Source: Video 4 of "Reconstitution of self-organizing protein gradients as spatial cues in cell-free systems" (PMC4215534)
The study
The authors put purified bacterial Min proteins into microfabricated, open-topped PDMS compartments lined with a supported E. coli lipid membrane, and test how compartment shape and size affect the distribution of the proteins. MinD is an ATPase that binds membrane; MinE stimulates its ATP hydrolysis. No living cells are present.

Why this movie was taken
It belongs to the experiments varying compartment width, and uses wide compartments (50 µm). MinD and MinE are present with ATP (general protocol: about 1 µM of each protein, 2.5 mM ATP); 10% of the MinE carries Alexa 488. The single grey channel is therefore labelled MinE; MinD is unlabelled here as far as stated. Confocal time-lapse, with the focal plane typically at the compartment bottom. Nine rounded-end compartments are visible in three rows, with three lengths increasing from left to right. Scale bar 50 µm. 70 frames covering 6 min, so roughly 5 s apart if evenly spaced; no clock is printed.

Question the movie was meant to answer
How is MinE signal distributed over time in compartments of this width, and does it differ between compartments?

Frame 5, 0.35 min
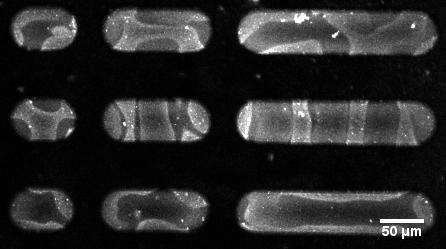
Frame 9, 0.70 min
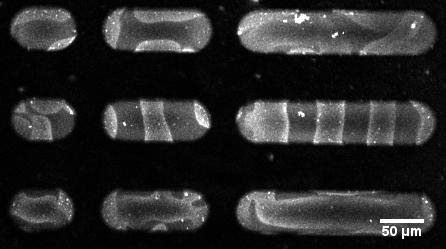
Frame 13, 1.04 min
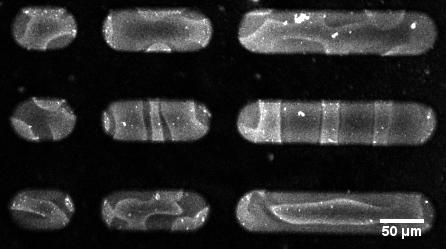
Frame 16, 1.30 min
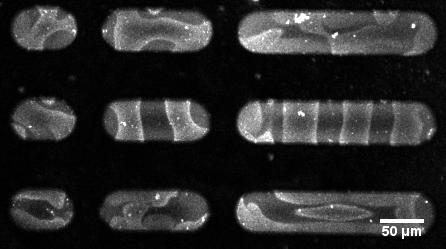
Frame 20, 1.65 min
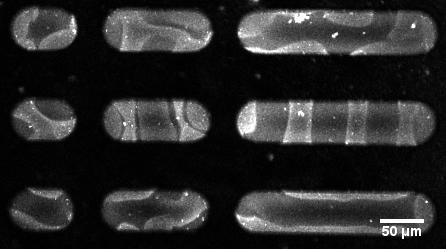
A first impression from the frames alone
A persistent polar defect sheds its last remnant on alternating side walls, then heals through a V-shaped state. Seen: the last polar remnant sits toward one wall at about 0.61, 2.00 and 3.39 min and on the opposite wall at about 1.30 and 2.70 min, with a hook-shaped zone joining pole to band in between. At 4.09-4.26 min remnants persist on both walls as a V. By 4.96 min the hook is gone and the adjoining band has a nearly straight polar edge. Inference: the pole carried a local transverse component, a phase running around the cap, added to the axial mode, and this was lost in one event. That resembles removal of a phase defect rather than ordinary cycle-to-cycle noise.

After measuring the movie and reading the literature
Rotation in one pole; healing not shown
At one end of a wide, cell-free compartment the Min protein wave partly circles the end cap beside bands that oscillate back and forth; it weakens late in the movie, but the hook and side remnants return, so the claimed permanent healing is not shown.

In one long banded compartment, MinE bands and gaps swap places every 15.9 frames, about 1.4 min. As the first reader saw, the left pole is asymmetric: its last bright piece shrinks toward the upper wall, and half a cycle later the neighbouring band hooks round the cap and leaves its last piece on the lower wall.

The alternation needs correcting. The times listed for each wall are one full period apart. In 4 of 4 complete cycles the polar remnant is at the top and the band remnant at the bottom. These are two structures within one cycle; the side does not switch between cycles.

The needed test is phase winding round the cap, before and after the V, against control caps. Before the V it is -1 in 3 of 3 non-overlapping one-period windows, on 25-27 of 27 loops each. At frames 33-48 the motion is clearly partly travelling: standing fraction 0.41, against 0.70-0.89 in control caps, and a slanted loop kymograph where the right cap gives a zig-zag. So a transverse, rotating component is well supported there.

Results against a simple rotor matter. Control caps that are mainly standing also wind, so winding number alone is not specific. In frames 17-32 and 55-70 the left cap is close to control values (0.75 and 0.67). Directly after the V, at frames 49-64, winding is 0 on 27 of 27 loops, which favours the first reader, and the small-loop signal is near standing late.

Against permanent healing, winding is -1 again on 27 of 27 loops in frames 55-70, though that window overlaps the previous one. An oblique slit and the lower- and upper-wall remnants return at frames 61-64 and 69-70. MinE is lost in the same order after the V (58, 63, 64, 69) as before (42, 47, 50, 53). I put survival of some rotation, perhaps after a momentary loss, at about 60%, and permanent loss at about 15%. The recording ends too early to settle it. Cause, pinning and MinD behaviour are untested.

Video 3 shows cap winding in one of its two widest compartments and in neither mid-width one. The source paper says only 'more complex' patterns; its one figure of this experiment does not show this compartment. Spiral rotations in chambers of this scale, moving spiral defects with mixed wave types and rotations in rod-shaped compartments are published. What remains new is a single example of a partly rotating cap beside standing bands.

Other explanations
1. Lost in one event at about 4.1-4.3 min (first reader). For: V, straight edge at frame 58, winding 0 on 27/27 loops at frames 49-64. Against: -1 on 27/27 in the overlapping frames 55-70, remnants and slit return, loss order unchanged. A temporary loss with return is compatible with the data. Permanent loss: about 15%; temporary loss and return: included in the 60% for survival.
2. Essentially standing wave with a bent node line, tilted by wall asymmetry. For: control caps also wind with standing fractions of 0.7-0.9, and the left cap approaches these in frames 17-32 and 55-70. Against: standing fraction 0.41 and slanted kymograph in frames 33-48. About 15% for the whole record; about 25% for the late frames alone.
3. Dirt, wall defect or off-plane wall signal deciding which wall is last. Compatible as a bias, since the side is the same in 4 of 4 cycles; not testable in one plane. As sole explanation about 5%.

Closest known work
PMC5217063 (opened), nearest: confined chambers show oscillations, travelling waves and spiral rotations round a fixed point, selected by size (for example rotation at 40 × 40 µm); oscillations are proposed to be truncated spirals. Same: rotation at this scale and kinship with oscillation. Differs: fully enclosed chambers; no rotating cap beside a standing-band train in the passages read.
PMC8175580 (opened): spiral defects created, destroyed and moving; simulated coexistence in space of homogeneous, travelling and standing waves. Differs: laterally wide chambers.
PMC5473585 (opened): MinE L3E mutant gives one- and two-way rotations in rod-shaped PDMS compartments. Differs: mutant, 10 µm width, whole-periphery rotation.
PMC4923923 (opened): shaped live cells with rotational, striped, transverse and transient mixed modes. Differs: in vivo.
PMC4215534 (opened): the source.
Left as new: only the particular composite, in one compartment.

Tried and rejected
Pixel-wise singularity maps gave many +/- points along low-amplitude node lines, so closed loops were used. Winding number alone was rejected as proof because control caps also wind. My own earlier claim of rotation through the whole movie was narrowed after non-overlapping windows and jittered loops. Cycle-to-cycle alternation was rejected on period grounds. Permanent healing was not supported by late images and loss order. Noise resampling moved r=13 handedness by only 0.005-0.011 but does not cover loop placement, which matters far more. In a check, with slightly shifted loops, left-cap handedness (0.51-0.82) overlapped the right cap's (0.30-0.55).

